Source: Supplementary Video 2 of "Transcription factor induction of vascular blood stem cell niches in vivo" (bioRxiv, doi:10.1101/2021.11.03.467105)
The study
The authors examine the endothelial cells of the caudal hematopoietic tissue (CHT), a vascular site in the tail where blood stem and progenitor cells lodge in the embryo. They inject one-cell-stage embryos with plasmids encoding transcription factors and look at vascular gene expression and blood stem cells in the injected animals.

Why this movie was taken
To look at vessels in the tail region of a living embryo, 72 hours post fertilization, injected with a three-plasmid pool (human ETV2, human SOX7 and zebrafish Nr2f2, each under the ubiquitous ubi promoter). Single greyscale panel, transmitted light (DIC); no fluorescent marker is shown. The operator focuses up and down through the tissue during filming, so some changes in the picture come from focus. A red arrow appears in the first frame; its exact target is not stated. One image every 150 ms, about 40 s in total; no printed clock. Scale bar 50 µm. No uninjected control is shown.

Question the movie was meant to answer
Is there blood flow in this region of the injected embryo, and if so, where and how does it move?

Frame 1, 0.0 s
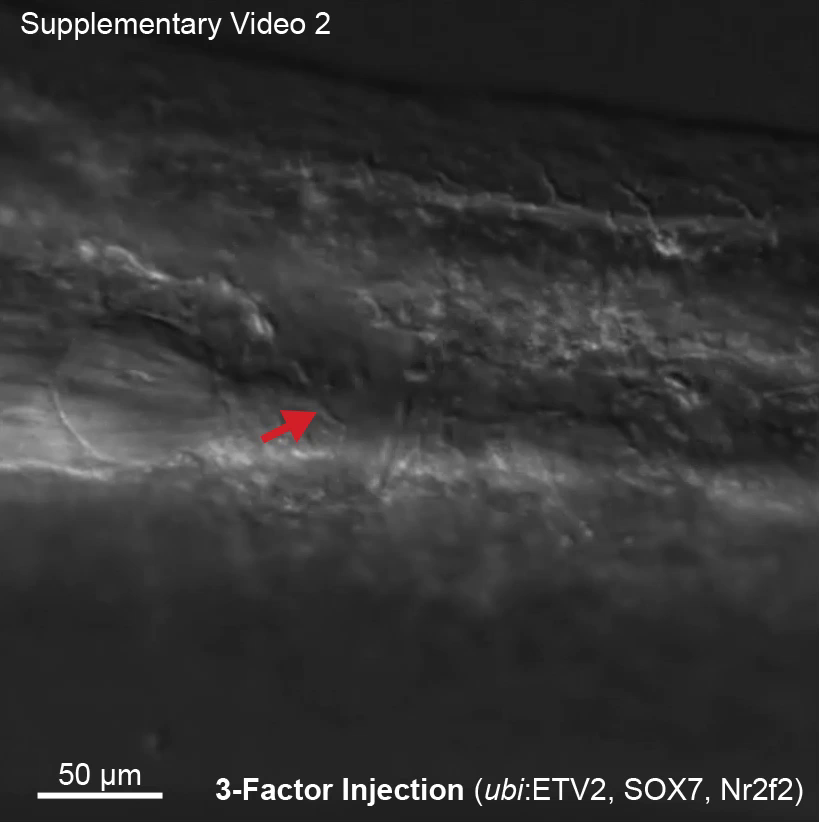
The system is the circulation in the tail of a living three-day zebrafish. In a normal embryo of this age, the heart drives red cells tailward through the caudal artery, and they return through the caudal vein and its plexus. That venous network forms the CHT, where slow flow and close endothelial contact help blood stem and progenitor cells lodge. ETV2 promotes endothelial identity, SOX7 acts in vascular development, and Nr2f2 favours venous fate. Driven by the ubi promoter from injected plasmid, they are probably expressed mosaically, and could push cells outside the normal vessels toward an endothelial program. The movie asks whether vessels here carry blood, since only a lumen connected to the circulation would pass moving cells.

For now the tissue can be read only as anatomy. DIC contrast picks out a smooth compartment with faint lengthwise streaks and a thin curved boundary, probably a block of muscle and its septum, beside coarser, granular tissue. The arrow points to a darker strip between them that could be a vessel lumen or merely a tissue cleft. A few slender bodies of red-cell size lie across that strip, but a still frame cannot separate flowing from stationary cells. Flow is therefore undetermined, and without a marker or control, no structure can be attributed to the injected factors.

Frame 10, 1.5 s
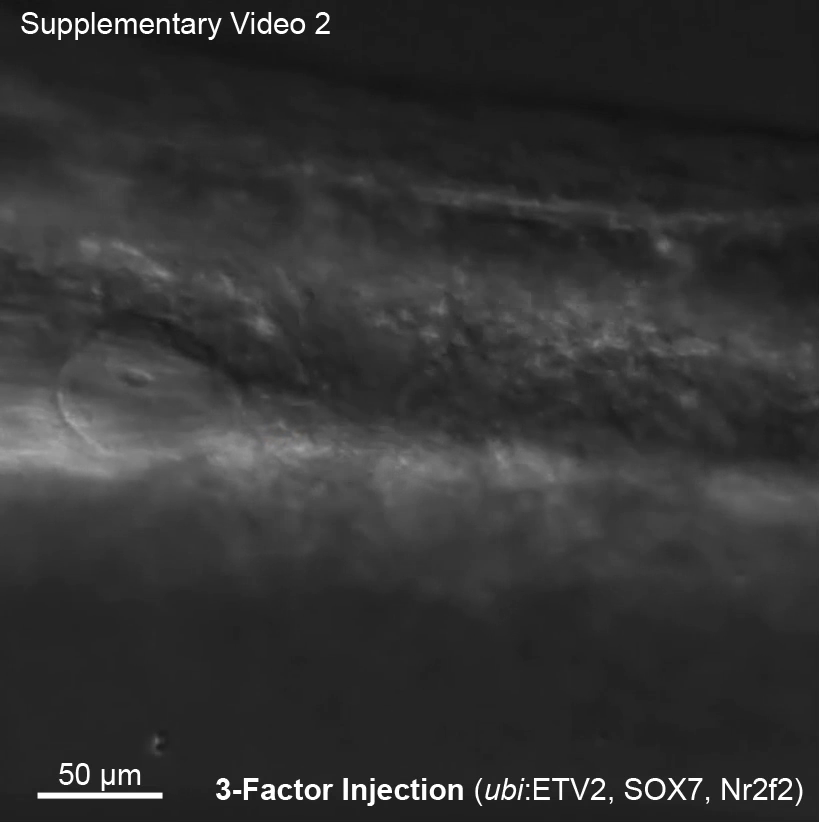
Blood cells are passing through a narrow channel that crosses the dark strip just ahead of the arrow, and they run ventrally, from the granular tissue toward the bright band. A pair of slender, roughly 10 µm bodies can be followed over three successive images (0.3 to 0.7 s): it advances about 12 µm, then about 20 µm, or roughly 75 rising to 120 µm/s, while the surrounding tissue stays put. Their size and shape fit zebrafish red cells, flattened ellipses seen on edge, and they travel one or two abreast. Only flow through an open lumen connected to the circulation would move cells this fast, since crawling is far slower.

The granular tissue that feeds the channel already holds slower cells, shifting toward the channel at about 28 µm/s. A second cross-axis path nearer the tail tip also carries cells ventrally, at about 30 µm/s. Flow is therefore present rather than undetermined. The channel could be an intersegmental vessel, a plexus branch or an abnormal connection. By 1.5 s the focus has moved off this plane, so the cells' fading does not show that flow stopped.

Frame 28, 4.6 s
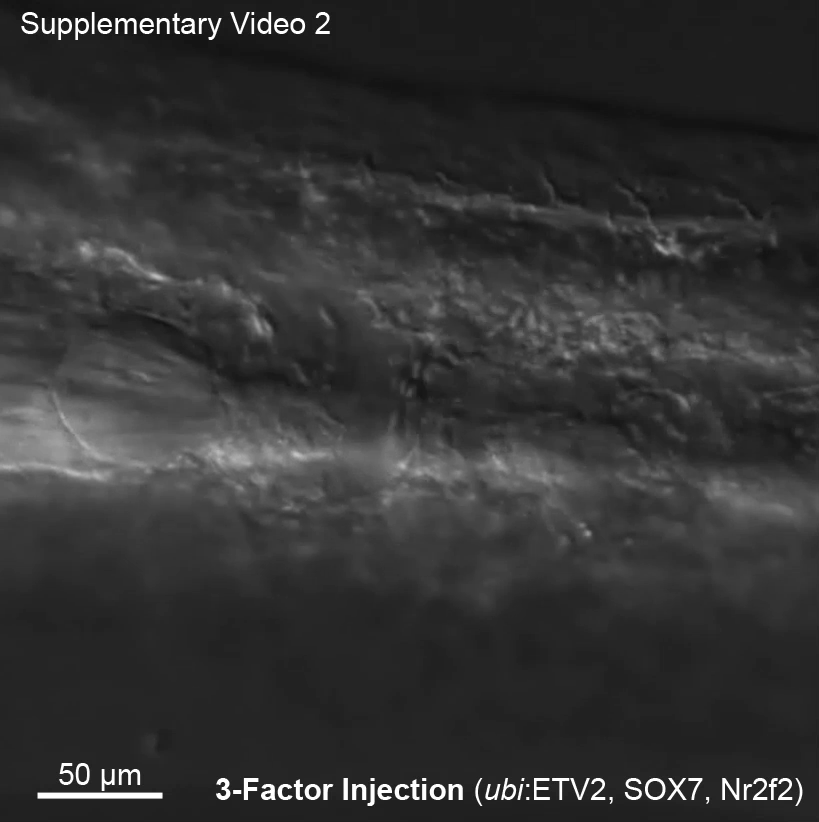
Blood cells keep running down the cross-axis channel, which shows a persistent, perfused lumen rather than a chance passage of a few cells. Flow continues even while the plane is blurred: blurred cells in the wide granular vessel still advance toward the channel, speed up to about 40 µm/s at its upper end and to about 110 µm/s lower down. As focus returns, a cluster at the upper end at 4.1 s drops a few micrometres per image and strings out into a slender file by 4.6 s. Neighbouring tissue sharpens without travelling, so refocusing is not the explanation. The cluster is cells crowding where a wider space narrows, and they separate as the flow accelerates, as conservation of volume requires.

A second, fainter stream reaches the channel from the opposite, headward side at about 125 µm/s. The granular band beside the channel is therefore one of two supplies: a wider, slower vessel packed with cells.

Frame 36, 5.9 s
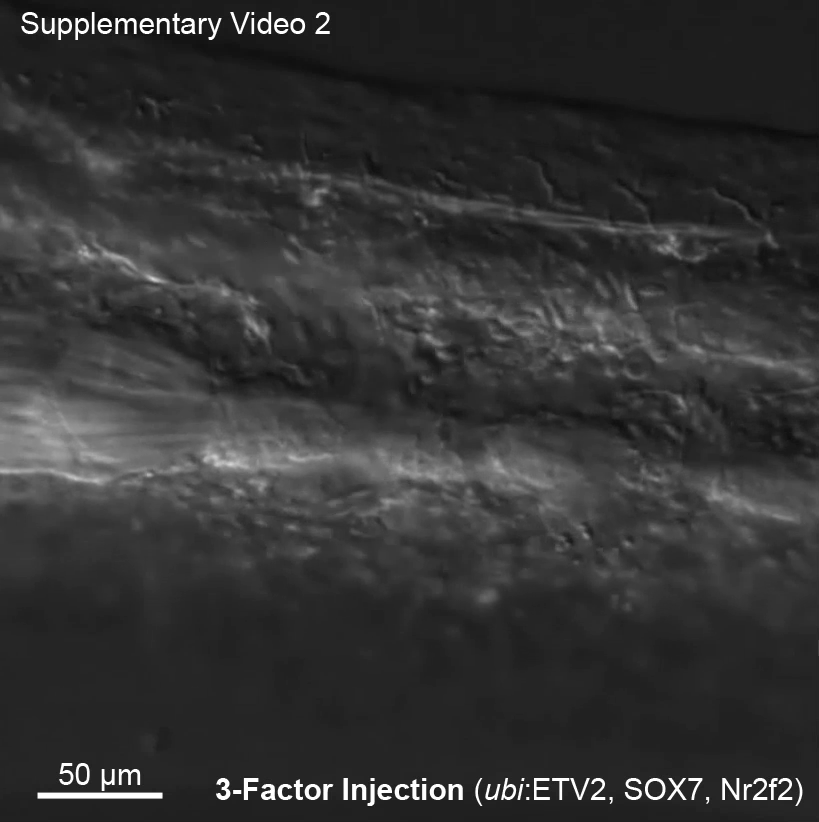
The granular band carries a wide, slow vessel packed with red cells, all moving along the body axis toward the channel's upper end at about 28 µm/s. Its slender bodies, about 10 µm long and the right size for red cells on edge, change tilt as they advance. A ring-shaped body at the band's lower edge stays within half a micrometre from 5.2 s on, so it is probably a wall, lodged or neighbouring tissue cell, and tissue drift cannot explain the motion.

At the channel's mouth the cells pick up speed, from about 35 to about 110 µm/s, and appear as long streaks down to the bright band at 4.7 s, smeared by fast movement. The wide vessel is thus feeding the channel. From the headward side, slender cells of the second stream reach the same mouth at about 120 µm/s, so the channel collects blood from two directions. Fewer sharp cells in the channel after 5.1 s go with a focus shift and a fixed curved structure at its upper end, and show neither pulsing nor stopped flow.

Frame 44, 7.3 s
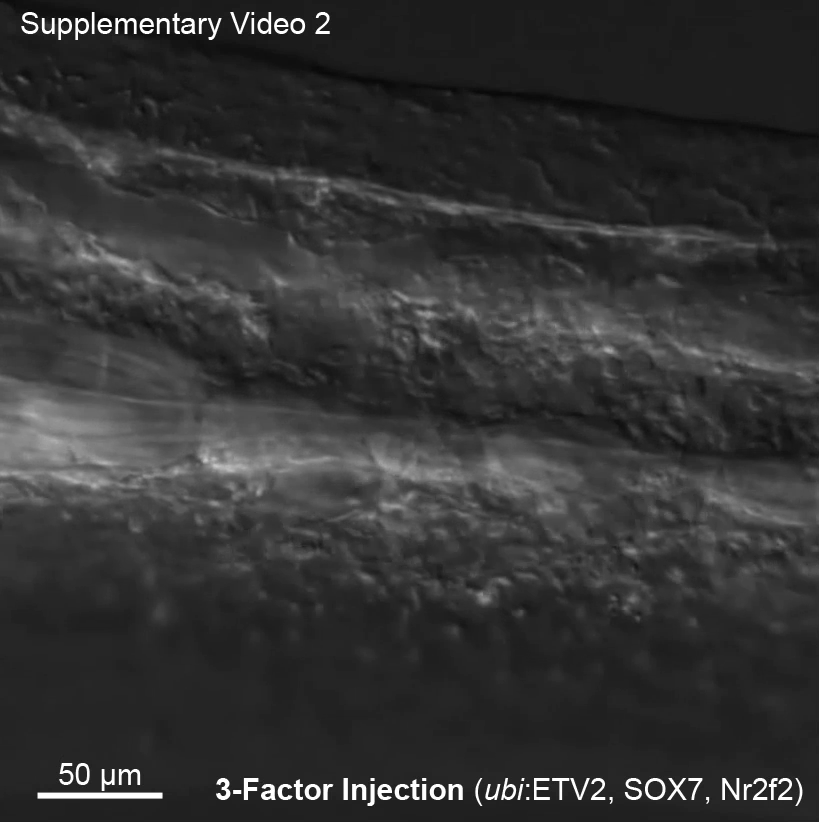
Red cells in the wide vessel move steadily along the body axis toward the channel's upper end, at about 28 µm/s, with no stop-and-go at heartbeat rate. Slender bodies seen on edge, lying nearly upright, shift together by about 5 µm per image between 5.9 and 6.8 s. The ring-shaped body below them holds still, so they are carried by blood rather than by tissue drift. Closely spaced, similarly oriented cells suit gentle flow in a broad venous-type space, although the vessel's identity is unproven.

The curved body at the channel's upper end stays in place from about 6.4 to 7.3 s. It is probably a lodged cell or part of the wall, so some of the earlier cluster there need not have been cells queuing to enter. Past it, the faint streaks in the channel still travel ventrally at roughly 100 µm/s, and the headward stream still arrives at about 130 µm/s. By 7.3 s the slender cells have faded as focus shifts, which does not show that flow stopped.

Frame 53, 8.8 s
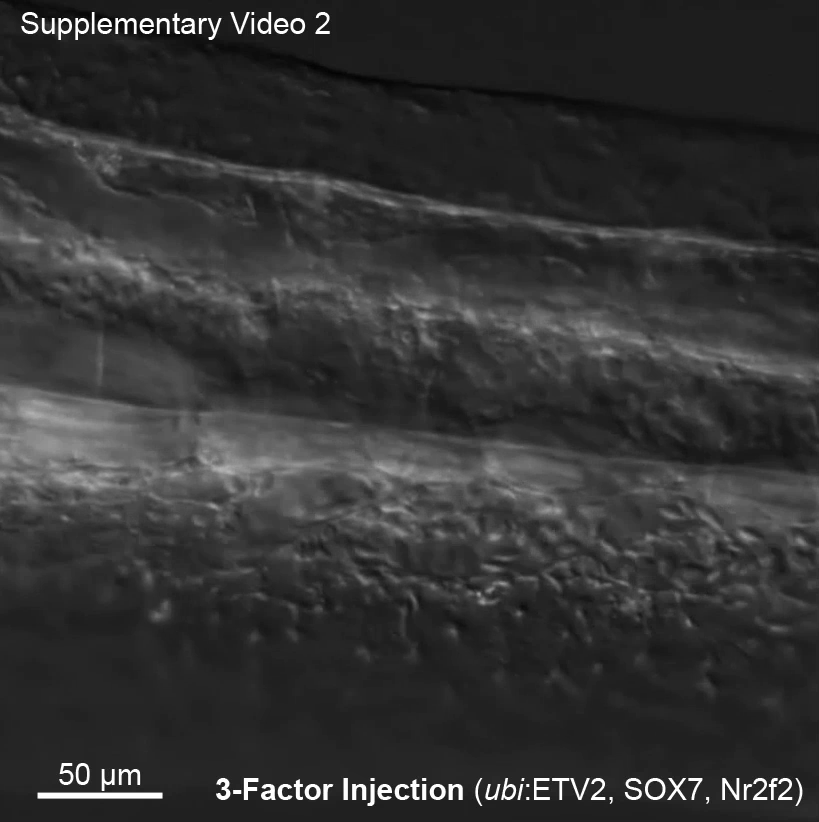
A second blood-filled space lies on the ventral side of the bright band, and its cells move headward, judging by the taper of the tail, at about 35 µm/s. As focus moves into it, many rice-grain-shaped bodies, about 8 to 10 µm long and consistent with red cells, sharpen into view. A fan of upright and tilted cells at 7.8 to 7.9 s flattens along the axis and slides on within the next few images. Nearer the tail tip, upright cells arrive from the second cross-axis vessel and join this bed.

At the foot of the main channel, a lens-shaped space about 40 µm long changes its inner shading in every image, so channel blood probably empties into it. Meanwhile, the ring-shaped cells across the dark strip keep their pattern, so much of that granular band is resident tissue beside the flowing vessel. Loosely packed cells at mixed angles suit slow flow through a broad venous plexus such as the CHT. No effect of the injected factors is shown.

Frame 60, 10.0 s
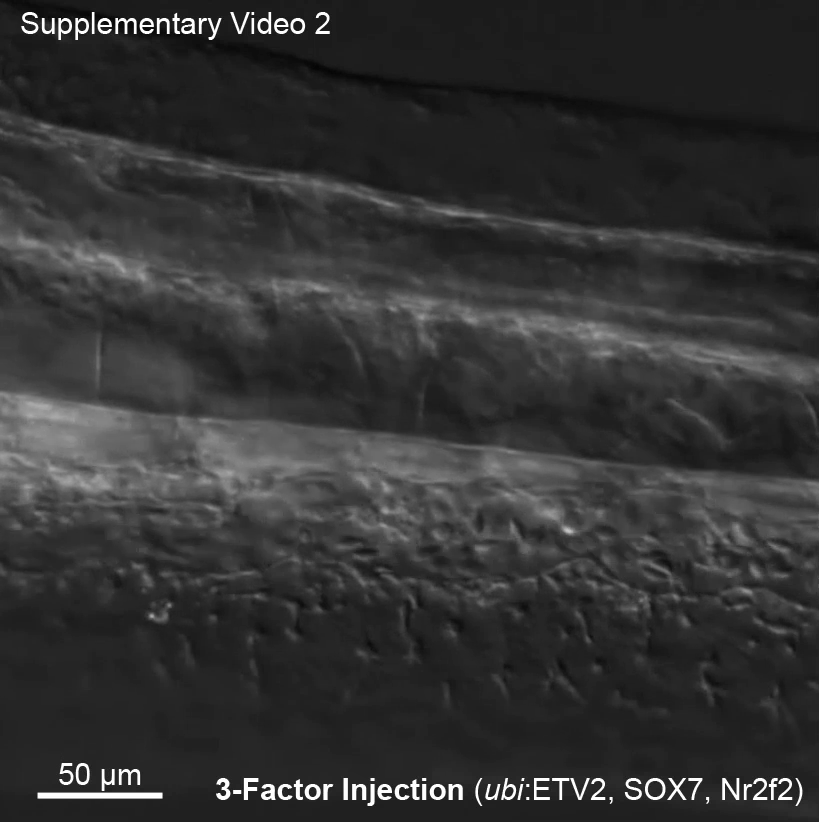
Red cells keep moving slowly headward through the vascular space beyond the bright band, at about 40 µm/s. Slender pairs near it change angle as they pass, while the branched bodies deeper in this tissue stay fixed while sharpening, so those are probably stromal or fin-fold cells rather than blood. Blurred cells in the wide vessel still drift toward the channel.

The notochord now gives the anatomy. Thin curved partitions resolve across the dark strip, as expected for walls between large vacuolated cells. The dark strip is therefore mostly notochord seen through its flank, and the channel runs over that flank at a shallower depth. The tissue beyond the bright band then lies where the caudal vessels and CHT should be, so its headward flow fits venous return. The wide vessel lies on the opposite, dorsal side. An intersegmental vessel could explain the channel, but a wide, axis-aligned blood space there would be unusual and possibly ectopic, though no control or marker tests this.

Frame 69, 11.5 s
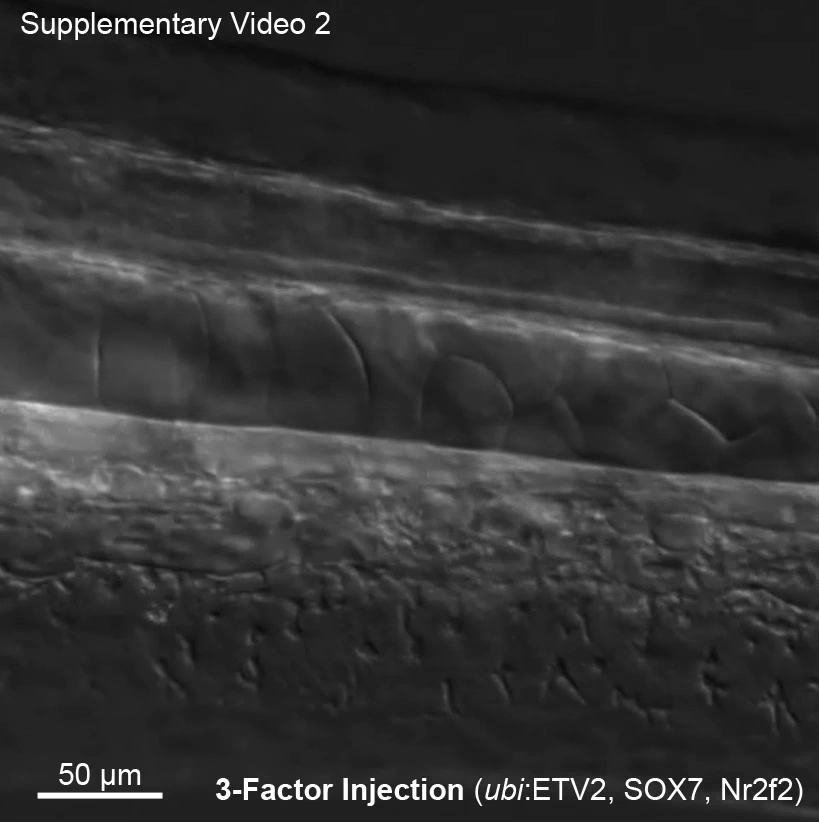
The notochord's large vacuolated cells now resolve clearly, which strengthens the 10.0 s reading. Their thin, curved walls span the rod and gain contrast without moving, so the plane is probably near the notochord's middle and the caudal vessels should lie in the tissue alongside.

Red cells there keep moving headward, at about 35 µm/s, which is the direction expected of blood returning to the heart in the caudal vein. Slender bodies change angle and grouping between 10.0 and 10.8 s as they pass, while the notochord walls hold position.

From about 10.8 s a rounded profile roughly 20 µm across stays in place among them. It is too large for a red cell and could be a resident stromal or perivascular cell, or a vessel seen in section. Farther ventrally, a smooth thin line borders axis-aligned streaks. The streaks lie in the moving bed, so the line is probably the vein's outer wall and the streaks blurred blood.

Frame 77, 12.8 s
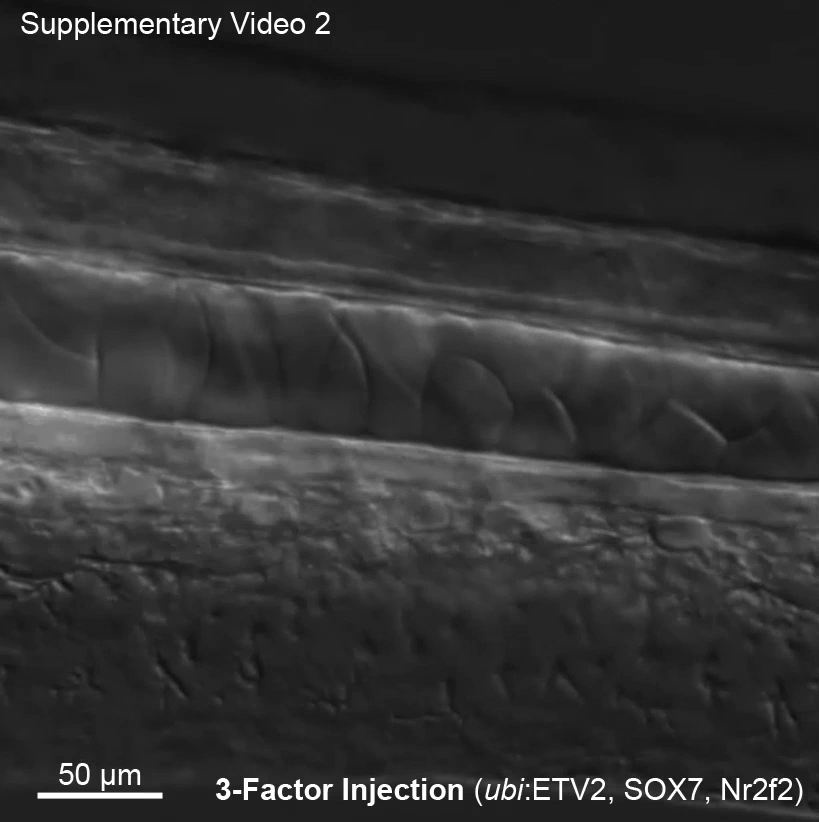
Blood runs fast and tailward through the caudal artery, which in zebrafish lies directly beneath the notochord. A smooth strip fills that position, with a core of moving blood about 10 µm wide. Small bodies and streaks break its even texture at 12.2 s and again, more distinctly, at 12.7 s, and smear out at 12.3 and 12.8 s. The pattern steps tailward by 13 to 30 µm between images, roughly 75 to 180 µm/s, while the notochord sheath and the rounded cells alongside hold still. Red cells blur at high speed and become distinct when they slow, so the alternation probably reflects the heartbeat. The bright band that earlier notes treated as a divider is therefore an artery, at least at this depth.

Farther from the notochord, red cells inside the thin venous wall move the opposite way, headward, at about 33 µm/s. Opposed fast and slow streams are the normal artery and vein pair. The 20 µm rounded profile stays put, as a resident cell would. An artery here is normal anatomy, not evidence of an injection effect.

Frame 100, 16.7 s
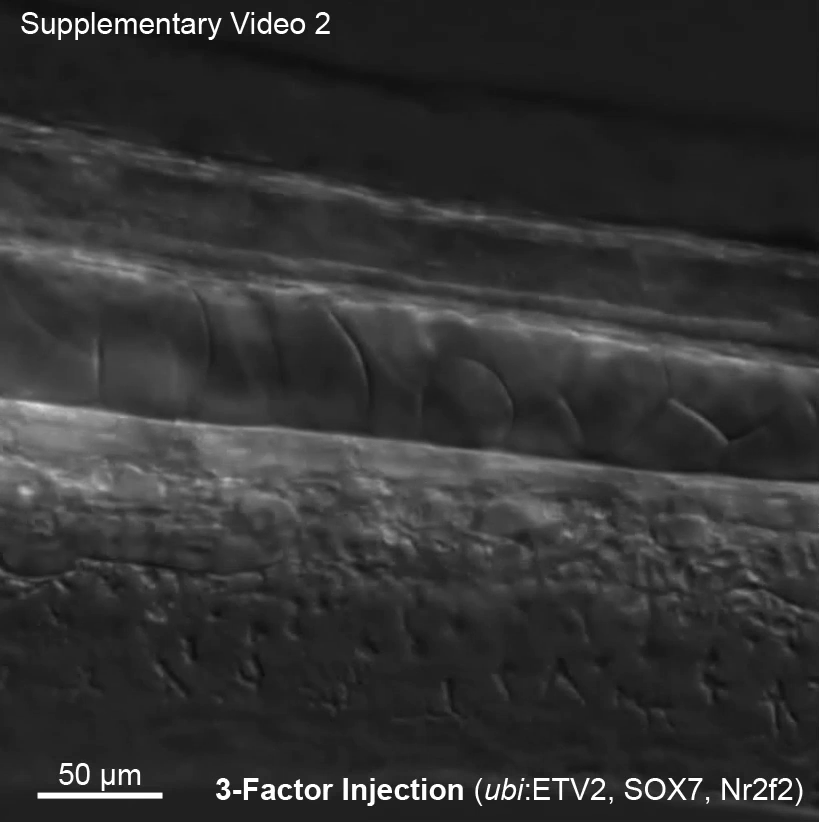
Blood keeps pulsing tailward through the caudal artery. One elongated cell near the artery's upper wall can be followed for about 2 s (14.7 to 16.7 s): it travels some 290 µm, about 145 µm/s on average, mostly alternating steps of 16 to 20 µm with steps of 28 to 33 µm. The lumen alternates in the same way between distinct rounded cells, as at 14.5 and 14.9 s, and smooth streaks. That repeats about 2.6 times a second, although at this sampling a rate near 3.3 would look the same. A normal heart at this age beats about 186 times a minute (PMC9251365), so heartbeat-driven flow fits either value. Cells in mid-lumen may be faster than this wall-side cell.

Farther ventrally, the vein comes into focus by 16.7 s. A continuous thin wall bounds a space roughly 20 to 25 µm deep, which curves closed beside a rounded profile, perhaps where the vessel bends out of plane or meets a plexus pillar. Cells inside move headward at about 31 µm/s, without a visible pulse. Its position suits a normal CHT vein.

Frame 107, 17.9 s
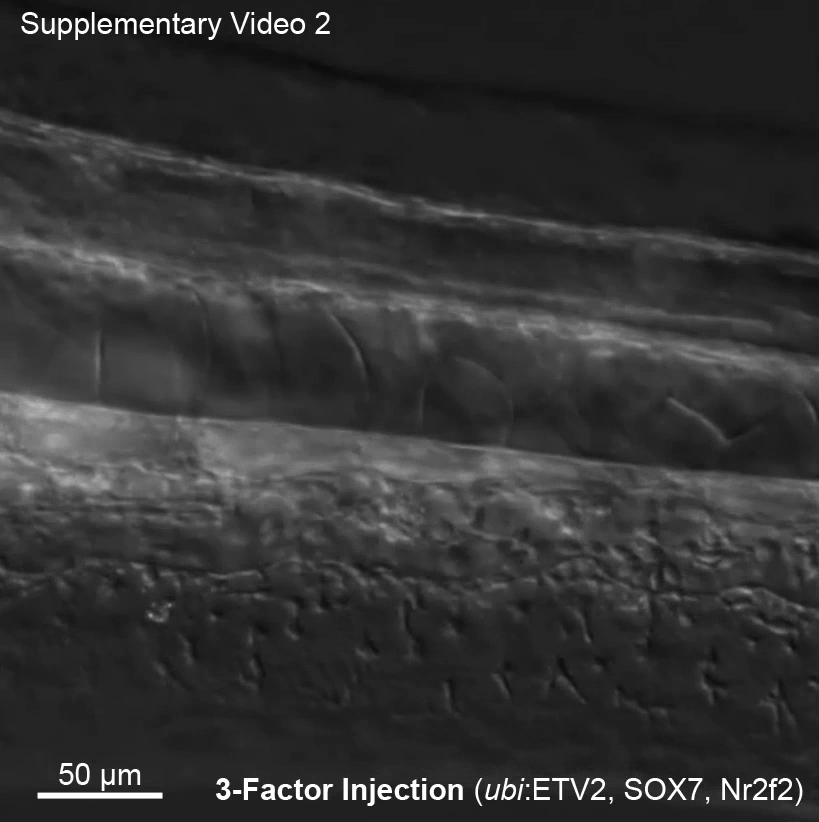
Red cells move headward through the ventral venous plexus at about 28 µm/s, changing angle and grouping as they go, while the notochord walls above them fade without shifting. From about 17.6 s, a few darker upright bodies stand close together against the ventral wall and almost hold their place to 17.9 s while their outline changes. They are probably cells slowed at the vessel edge, though a short cross-branch remains possible.

The thin ventral wall can now be followed as a wavy line along most of the tail, past the point where the vein seemed to end. The closed end described at 16.7 s was therefore probably a focal effect, and the wall probably borders a continuous venous bed. The axis-aligned streaks inside it are travelling blood, opposite in direction to the artery just above. This layout suits a normal CHT, so nothing here points to an injection effect.

